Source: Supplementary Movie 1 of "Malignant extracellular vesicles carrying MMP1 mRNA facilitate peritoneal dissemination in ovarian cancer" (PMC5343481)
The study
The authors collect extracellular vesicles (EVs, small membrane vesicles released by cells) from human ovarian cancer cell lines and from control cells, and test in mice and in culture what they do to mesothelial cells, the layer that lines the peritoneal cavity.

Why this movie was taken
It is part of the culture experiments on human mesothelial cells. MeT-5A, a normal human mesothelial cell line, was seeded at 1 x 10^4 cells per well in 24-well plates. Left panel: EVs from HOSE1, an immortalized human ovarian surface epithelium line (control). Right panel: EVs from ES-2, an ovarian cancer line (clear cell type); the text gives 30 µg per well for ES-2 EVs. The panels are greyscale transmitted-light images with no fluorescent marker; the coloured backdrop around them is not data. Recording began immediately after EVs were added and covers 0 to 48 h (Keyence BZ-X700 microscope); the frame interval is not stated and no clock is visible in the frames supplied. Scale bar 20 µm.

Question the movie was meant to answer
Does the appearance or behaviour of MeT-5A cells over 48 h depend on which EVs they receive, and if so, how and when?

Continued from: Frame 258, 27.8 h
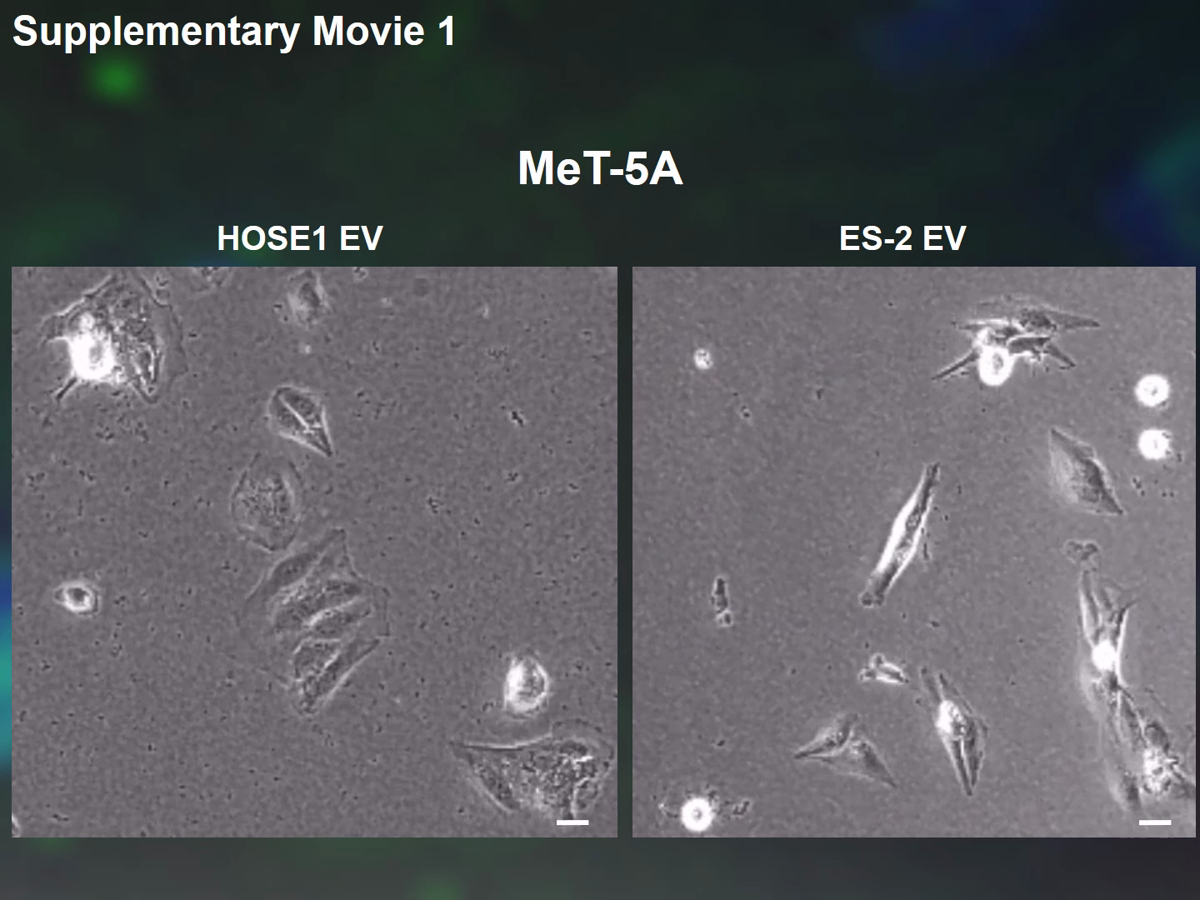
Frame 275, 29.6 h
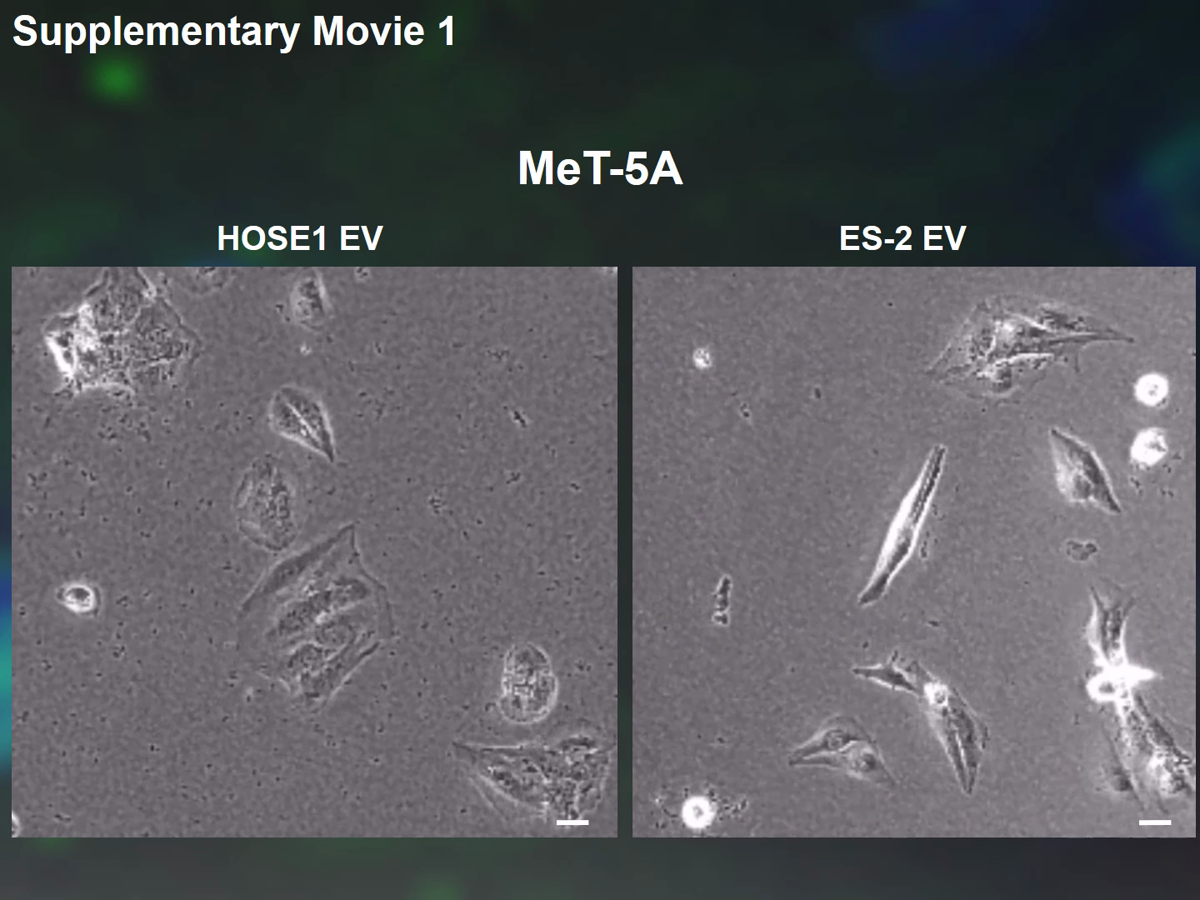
MeT-5A cells keep dividing and respreading in both wells. Beside the lower control cluster, the bright cell I suspected of entering mitosis rounds, becomes two clear bodies, then flattens into a short oval holding both daughters. The bright upper control cell briefly becomes two-lobed and spreads into its group, while the middle cluster extends thin margins around its narrow cells.

In the ES-2 well, the rounded upper cell flattens into a broad, ragged margin, weakening my idea that daughters there regain elongation directly. The small body returns to the spindle, touches it, then swings and forks while staying in contact. This active shape change favours a motile cell over the shed fragment I considered. The central bundle tapers further and the teardrop narrows and thickens, probably through contraction.

The ball in the column, round for more than 6 h of culture time, breaks into irregular, very bright lobes, throws off a small body and bulges on both sides as the column's top shortens. No pair of flattening daughters follows, so blebbing death after a failed mitosis is likelier than division, though a second round lobe beside it leaves some doubt. The lower right-edge cell turns lobed, while the upper one and the lower-edge cell remain round.

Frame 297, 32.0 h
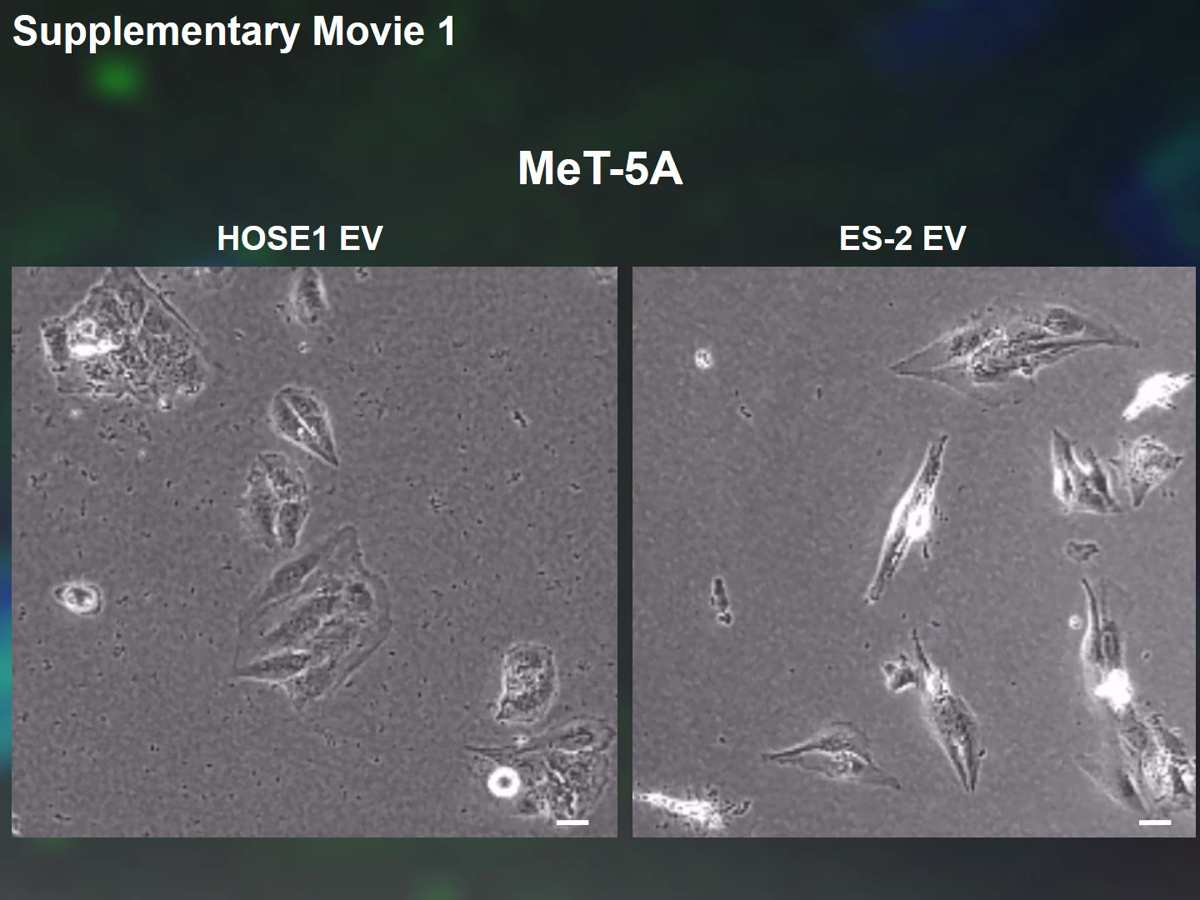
MeT-5A cells in the ES-2 well leave unusually long rounding, but not by dividing. The lower right-edge cell, round for about 14 h of culture time, flattens into a granular, angular single cell, as expected of slippage out of mitosis without cleavage, though release from weak adhesion would look similar. The lower-edge cell, round for about 11 h, changes within one image into a thick, bright, ragged strand; the upper right-edge cell, round for about 12 h, becomes lobed and then jagged. Neither forms a thin margin, so these look more like blebbing and collapse than recovery.

Division continues in both wells. In the ES-2 teardrop, part rounds while pointed ends stay attached, then becomes two-lobed and resolves into narrow cells side by side, so it probably already held more than one cell. One member of the central bundle rounds against its spindle-shaped partners, probably entering mitosis. An isolated control cell rounds, splits and flattens within one broad outline, and a lower-cluster cell rounds.

The small motile cell separates from its spindle neighbour, then returns. The column's bright mass shrinks as narrow processes spread above it; a small bright body appears alongside, which fits the blebbing I favoured.

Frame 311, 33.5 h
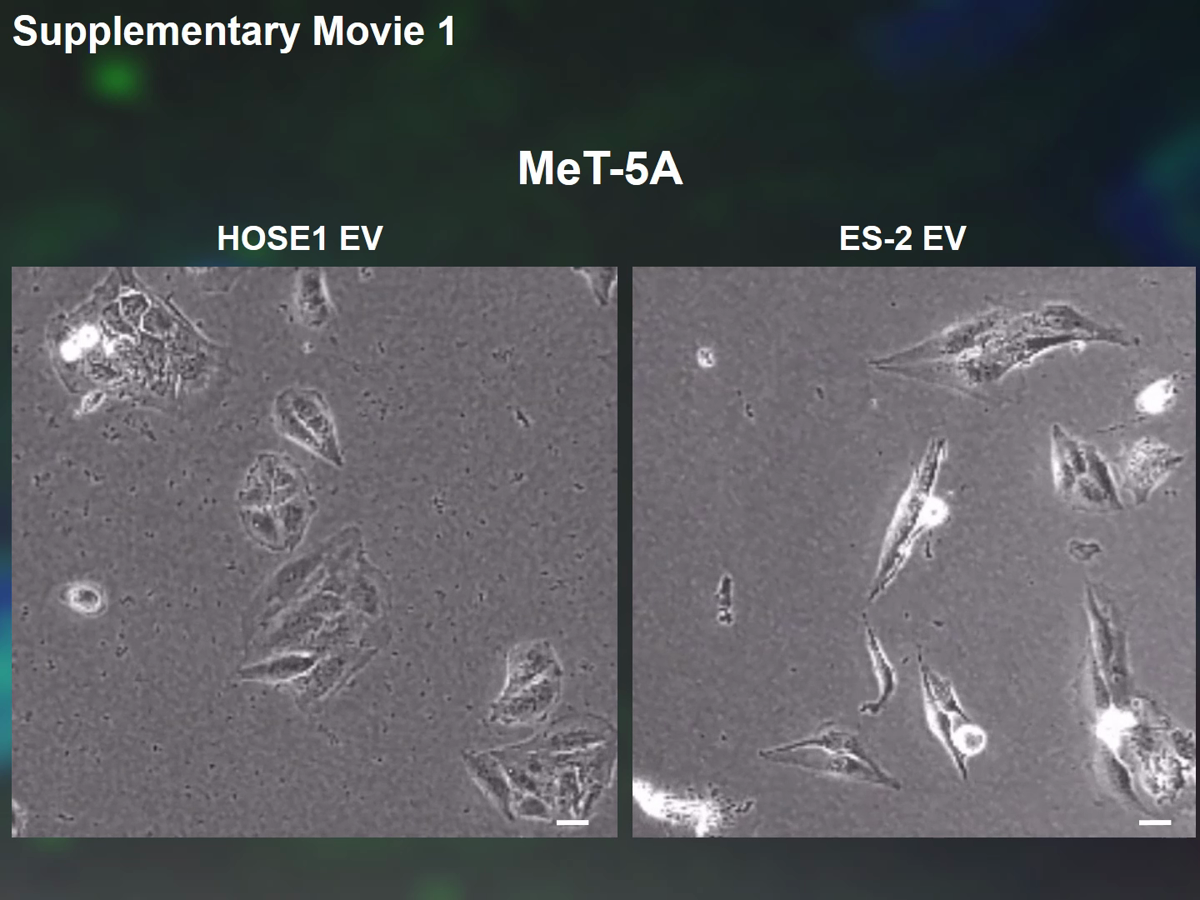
Control MeT-5A cells are dividing and fitting their daughters back into cohesive, epithelial-like islands. The rounded lower-cluster cell splits and flattens among its neighbours; a middle-group cell rounds and resolves into a compact, four-part rosette within one smooth rim; a bright upper-cluster cell becomes two bodies. Cell-cell adhesion probably helps hold the flattened daughters together.

In the ES-2 well, the small motile cell instead stretches, lets go of its spindle neighbour and becomes a thin, curved spindle reaching toward the central bundle, consistent with adhesions turning over quickly. Part of that neighbour then rounds, probably entering mitosis, while a pointed portion stays attached, so I should not have treated it as a single cell. The central bundle's rounded member remains undivided. The jagged upper right-edge cell pulls away from a long, thin strand and shrinks into a compact, bright body, which fits collapse rather than a return to spreading. The lower-edge strand stays thick and ragged.

The bright body beside the column travels steadily away to the upper group without spreading, favouring a drifting fragment or loose cell over an adherent daughter; the column's bright mass remains irregular.

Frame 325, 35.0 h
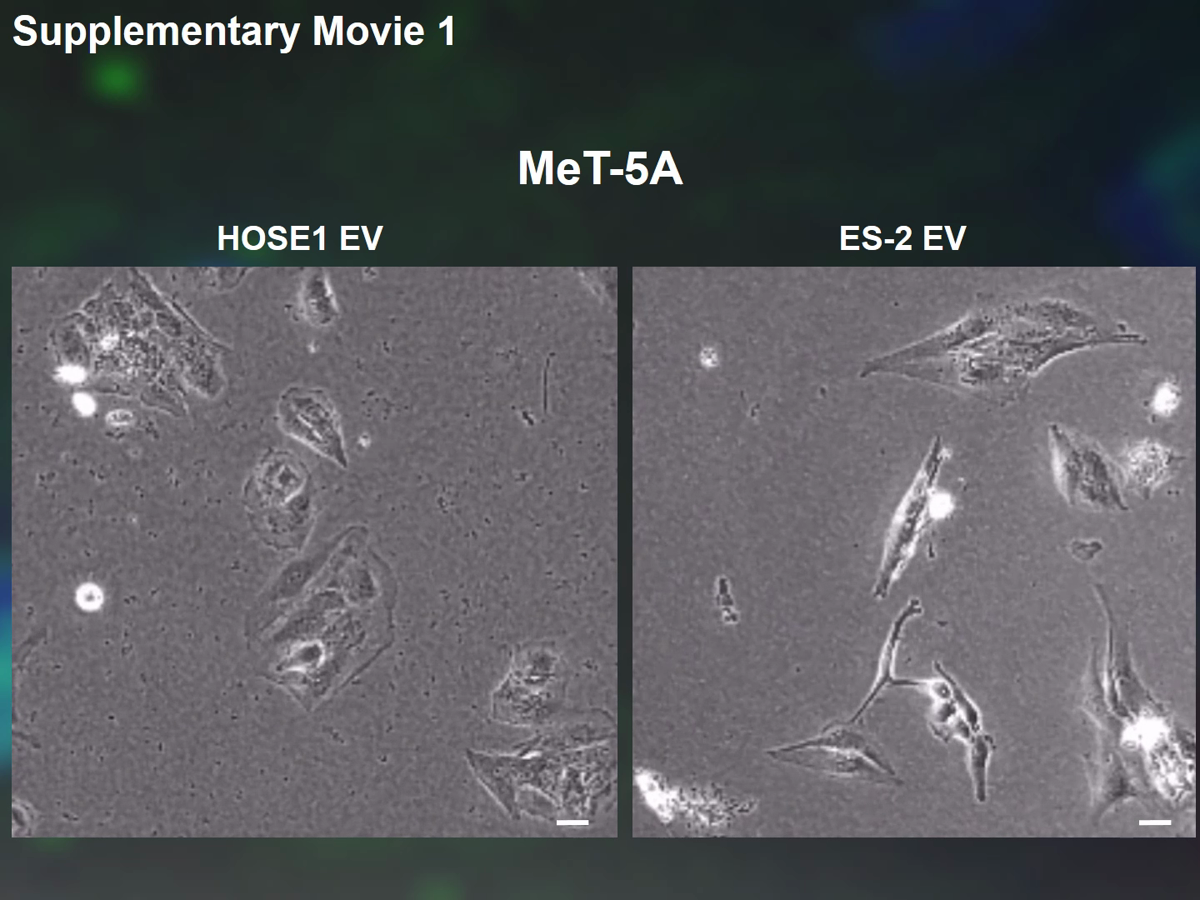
MeT-5A cells given ES-2 EVs finish a division without losing their polarized, loosely connected shape. The spindle neighbour's rounded part becomes two small bodies, confirming the suspected mitosis; they flatten along the old axis, and this group throws out a long process, then withdraws it. The small motile cell first contracts, then extends three slender arms that bridge to this group and the lower spindle. Its upper arm touches the central bundle's tip and lets go, so these contacts are exploratory, probably actin-driven protrusions with short-lived adhesions.

The central bundle's rounded member remains undivided, suggesting delayed mitosis or failing attachment. The lower right-edge cell stays flat but granular with few protrusions, while the upper one has become a small, bright body that barely changes shape, as expected of a dead cell.

Control islands stay cohesive while rearranging: the rosette's cells shift within one rim, and a narrow middle-cluster cell shortens and brightens. An isolated cell also rounds, perhaps for mitosis. The two bright upper-cluster bodies now lie at its edge, still unspread, so extrusion or death is as plausible as the division I inferred.

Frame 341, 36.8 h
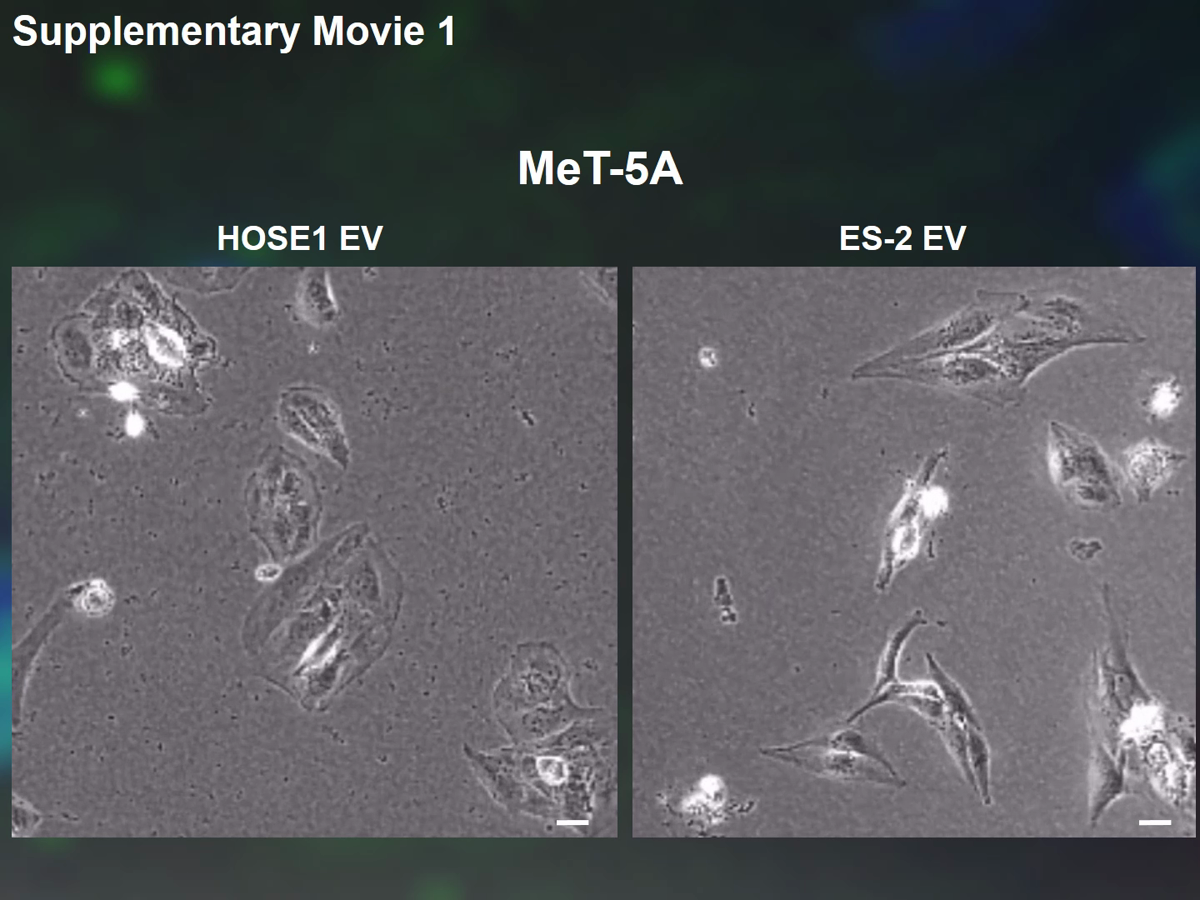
MeT-5A cells given ES-2 EVs keep making and breaking thin contacts while their daughters elongate. The small motile cell shortens its upper arm, loses its lower link to the spindle and later reaches it again, still bridged to the recently divided group. That group sends up a new process and draws out into slender spindles, supporting polarity rebuilt after mitosis, probably through localized actin protrusion. The central pair shortens and a second cell rounds inside it, perhaps for mitosis, while the first stays bright and undivided. At the lower edge, a bright granular mass pulls inward and compacts among fragments; death is plausible.

In the control islands, the middle-cluster cell resolves into two narrow bodies side by side, so mitosis is likely. Cells in the lower and then upper clusters round while their neighbours stay joined. A small body leaves the upper cluster and two bright ones shift along its edge, favouring shedding over division. A long, thin cell process also reaches the isolated control cell, so elongation is still not exclusive to ES-2 EVs.

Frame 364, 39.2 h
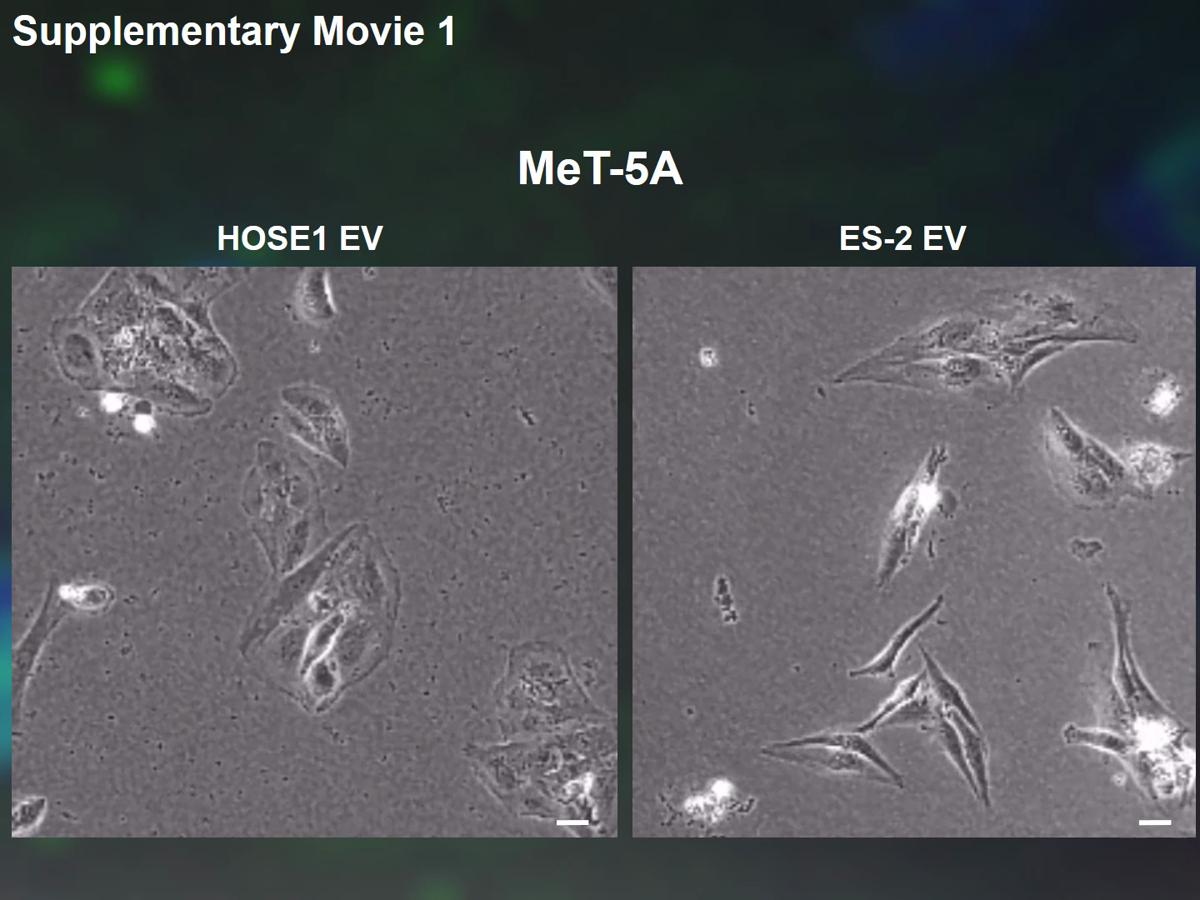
Control MeT-5A cells finish divisions without breaking up their islands. The rounded lower-cluster cell splits and is quickly reabsorbed; the rounded upper-cluster cell then divides, and its daughters narrow, flatten and merge into a broad, smooth outline within about 3 h of culture time. The two bright bodies at its edge stay unspread, still favouring shedding. In the middle cluster, the lower margin contracts and brightens around narrow cells, then spreads again. A small round body reaches this region first, so division and contraction around a loose cell are both possible.

ES-2-treated cells instead separate as they remodel. The small motile cell detaches as a free spindle and leaves a second short spindle in the bridge, so the three-armed "cell" I described probably included two overlapping cells. In the central bundle, the two rounded cells part ways: the recent one elongates and flattens within an hour or so, as after a normal mitosis, whereas the one round for about 7 h dims, leaves a pale round bleb at its side and persists as a compact bright mass, so death is likelier than recovery. Near the column, the lower triangular cell rounds, then a narrow process appears there; mitosis is plausible but cleavage is hidden.

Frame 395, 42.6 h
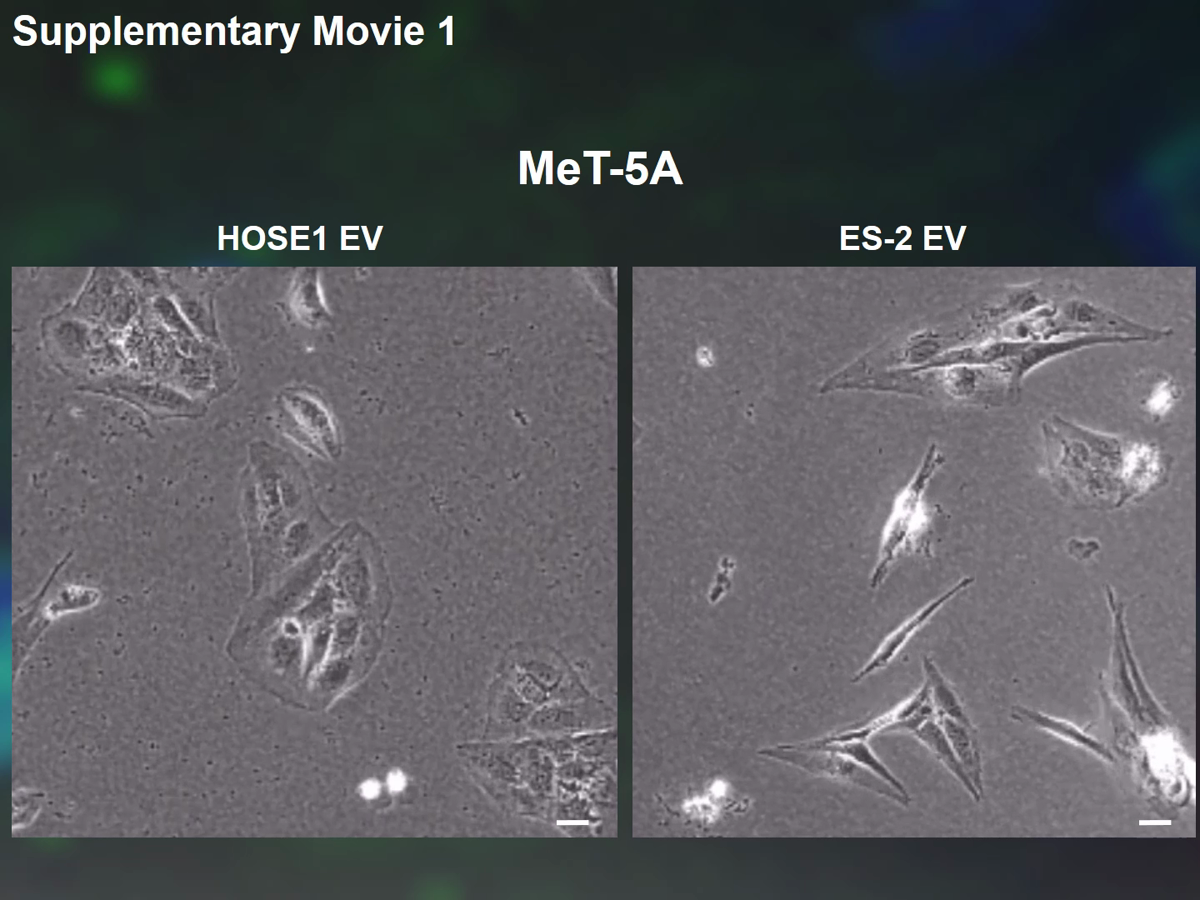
MeT-5A cells given ES-2 EVs keep dispersing as slender, separate cells. The free spindle shortens, then stretches into a thin, straight cell, while the narrow process beside the column extends outward until only its inner tip lies near the mass. It was therefore probably a cell crawling out, not just a process, though its parentage is hidden. In the upper group, two bright round bodies appear abruptly and flatten quickly, so division is likely; a bright oval then forms nearby and narrows, as the group's ends stay pointed. Not every cell elongates: the one beside the compact right-edge body widens and grows a ragged margin. The central pair's bright mass becomes rough-edged, making blebbing or death plausible.

Control islands remain cohesive, and the contracted middle-cluster cells flatten within one smooth rim. The two bright bodies leave the upper cluster and travel over this island without spreading or sticking. That confirms they were loose, though they could be dead cells or a detached dividing pair.

